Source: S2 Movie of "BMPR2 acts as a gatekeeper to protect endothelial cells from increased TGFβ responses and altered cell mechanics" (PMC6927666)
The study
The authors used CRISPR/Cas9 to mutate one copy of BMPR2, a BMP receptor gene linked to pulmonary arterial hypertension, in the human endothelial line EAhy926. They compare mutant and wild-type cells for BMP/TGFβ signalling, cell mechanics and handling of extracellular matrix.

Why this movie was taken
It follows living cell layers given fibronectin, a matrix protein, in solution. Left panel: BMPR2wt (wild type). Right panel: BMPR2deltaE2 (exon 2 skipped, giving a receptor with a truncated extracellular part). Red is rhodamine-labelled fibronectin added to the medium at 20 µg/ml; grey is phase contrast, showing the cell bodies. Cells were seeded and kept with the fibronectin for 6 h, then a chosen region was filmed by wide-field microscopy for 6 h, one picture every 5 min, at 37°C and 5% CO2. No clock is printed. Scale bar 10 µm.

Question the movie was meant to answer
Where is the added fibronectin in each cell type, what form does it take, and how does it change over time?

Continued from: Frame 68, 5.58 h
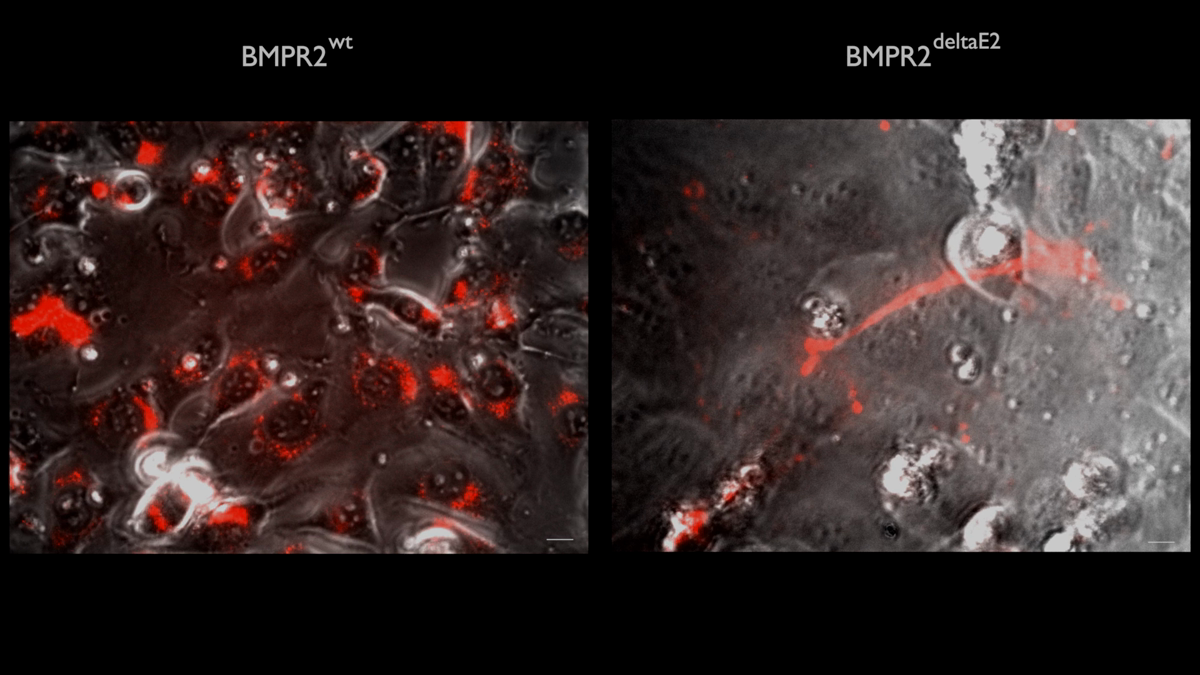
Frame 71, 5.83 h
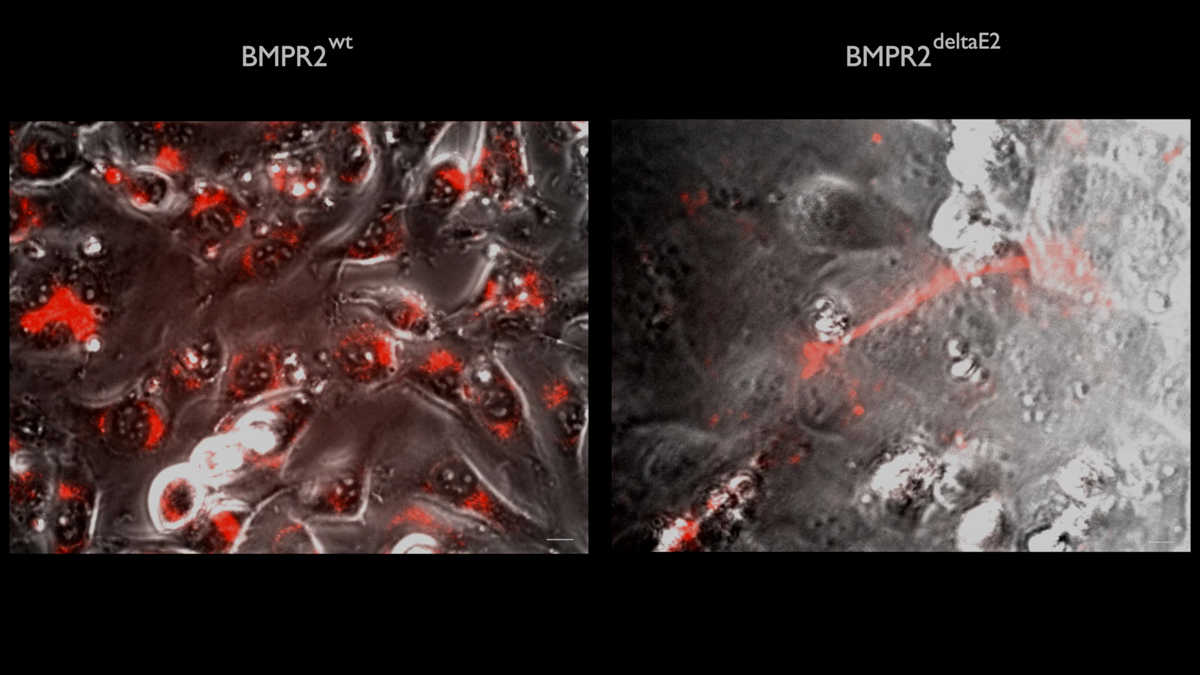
The wild-type cells change shape within minutes while keeping their fibronectin beside the nuclei. Low in the layer, the glaring cell pushes bright, rounded lobes along its neighbours by 5.67 h, and the chain swings sideways by 5.83 h. Its label stays mostly in the basal lobe, as expected if large blebs exclude vesicles; overlapping cells or death remain possible. The adjacent nuclear crescent stays compact. The ringed cell forms a full ring at 5.67 h, then opens to an arc with its nucleus visible by 5.83 h; it has not divided, and its rounding waxes and wanes. Beside the smooth area, the spindle-shaped cell raises a thick border at 5.75 h, then shortens with a ruffled edge, its grains beside the nucleus. No fibril forms.

The BMPR2deltaE2 cable keeps its course. The rounded body's flared rim withdraws by 5.75 h without dragging it, so the rim probably adhered to it weakly. A domed cell abruptly appears nearby, probably lifting or settling. The cable's ends look more diffuse, but defocus and brighter phase signal may explain this.

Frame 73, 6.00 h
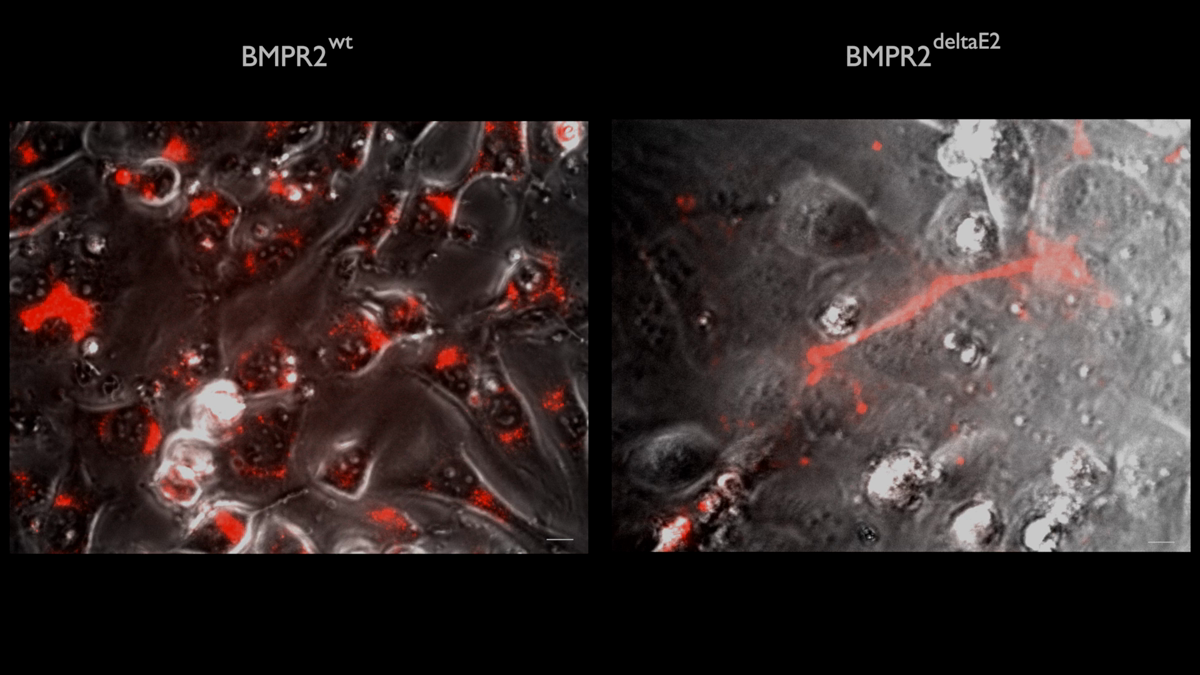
The wild-type cells end the movie still contracting and sliding over one another, with their fibronectin beside the nuclei. Low in the layer, the glaring chain swings upright and breaks into separate lobes by 6.00 h, exposing a flat nucleus ringed by fine grains; overlapping cells therefore explain part of that complex, while blebbing or death remains possible for the lobed cell. The ringed cell near the top brightens again at 5.92 h and reopens to an arc by 6.00 h, still undivided. Above the smooth area, a cell loses its straight lower edge and narrows obliquely, its label following the body. Nearby, scattered grains condense into a wedge against a curved border, again as mobile vesicles would.

The BMPR2deltaE2 cable and its fan sharpen along the same course as the bright haze falls, so the diffuse ends at 5.83 h were mostly optical. Its short arm is now drawn into a knot, still joined by a row of beads to the small deposit nearby, and its span from end to end is about 110 µm, against about 130 µm at the start. Cell pulling or compaction could shorten it; growth is not seen. Over these 6 h, wild-type label stays granular and cell-associated, probably internalised, whereas mutant label persists as a deformable, anchored cable that was already present at the start.

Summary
Endothelial cells can internalise soluble fibronectin or, from other work, stretch it through integrins into fibrils (PMC5741729). These two layers already differ at 0 h, after 6 h of exposure. Wild-type cells keep fibronectin as grains, caps and dense masses beside their nuclei. They ruffle, contract and trade neighbours, and the label travels with them. Two cells probably divide: one pair (about 1.75 h) breaks into granules instead of clearly respreading, whereas the other (by 2.67 h) flattens by about 3.4 h. Crescents loosen into grains and repack, as crowded vesicles would. Retracting cells leave unlabelled strands (about 1.92–2.08 h), and no long fibril forms.

The BMPR2deltaE2 layer holds one long, thick cable throughout, and a cell beside it probably divides at 0.25 h. The cable behaves like anchored but flexible matrix: it arches (2.33 h), kinks (3.42 h) and is nearly straight at 6.00 h, while its far end alternates between hook, band and fan. Cell traction probably reshapes it, though focus drift explains some of the blurring, as at 5.00 h. It does not lengthen; its end-to-end span falls from about 130 to about 110 µm as the short arm is drawn into a knot. Its assembly was not filmed.

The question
The movie answers partly: location and form clearly, change over time less so. In wild-type cells, fibronectin is granular and perinuclear in every shown frame (0.00, 2.08, 3.42, 5.00, 6.00 h). It moves with cells and is probably internalised, but wide-field imaging cannot prove this, and some dense masses may be surface aggregates. In BMPR2deltaE2, most visible fibronectin is a long, probably extracellular cable, with fragments and few perinuclear grains, in the same frames. Wild-type label redistributes within minutes; the mutant cable persists, deforms and shortens slightly, and from about 3.3 h a beaded link joins its short arm to a small nearby deposit. Net uptake, degradation and assembly rates cannot be read, partly because the label haze fluctuates from frame to frame, and one field per genotype cannot establish the mutation as the cause.

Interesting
1. Wild-type cells move and exchange neighbours, whereas the mutant layer looks flatter and quieter around its cable, although cells there also round up and probably divide. Matrix anchorage or altered contractility could restrain it. Confidence is moderate for this field, low for cause. Track labelled nuclei in many fields, measure traction, and repeat with fibronectin assembly blocked.

2. Two rounded bodies stay beside the mutant cable for most of the movie (0.00–6.00 h). They could be dead cells stuck to matrix or poorly cleared by neighbours. Confidence is good for persistence, low for identity. Add a death dye, wash gently, and image in three dimensions with a membrane marker.

3. A dividing wild-type cell appears to pass on its fibronectin unequally: at 2.67 h only one of the paired bodies clearly shows label, and after both flatten and lose their halos (3.33–3.50 h) the partner still shows little. Inherited cargo could leave daughters with different integrin or matrix supplies. Confidence is moderate for this one pair, low in general. Image labelled chromosomes and lysosomes confocally, and quantify fibronectin in both daughters.

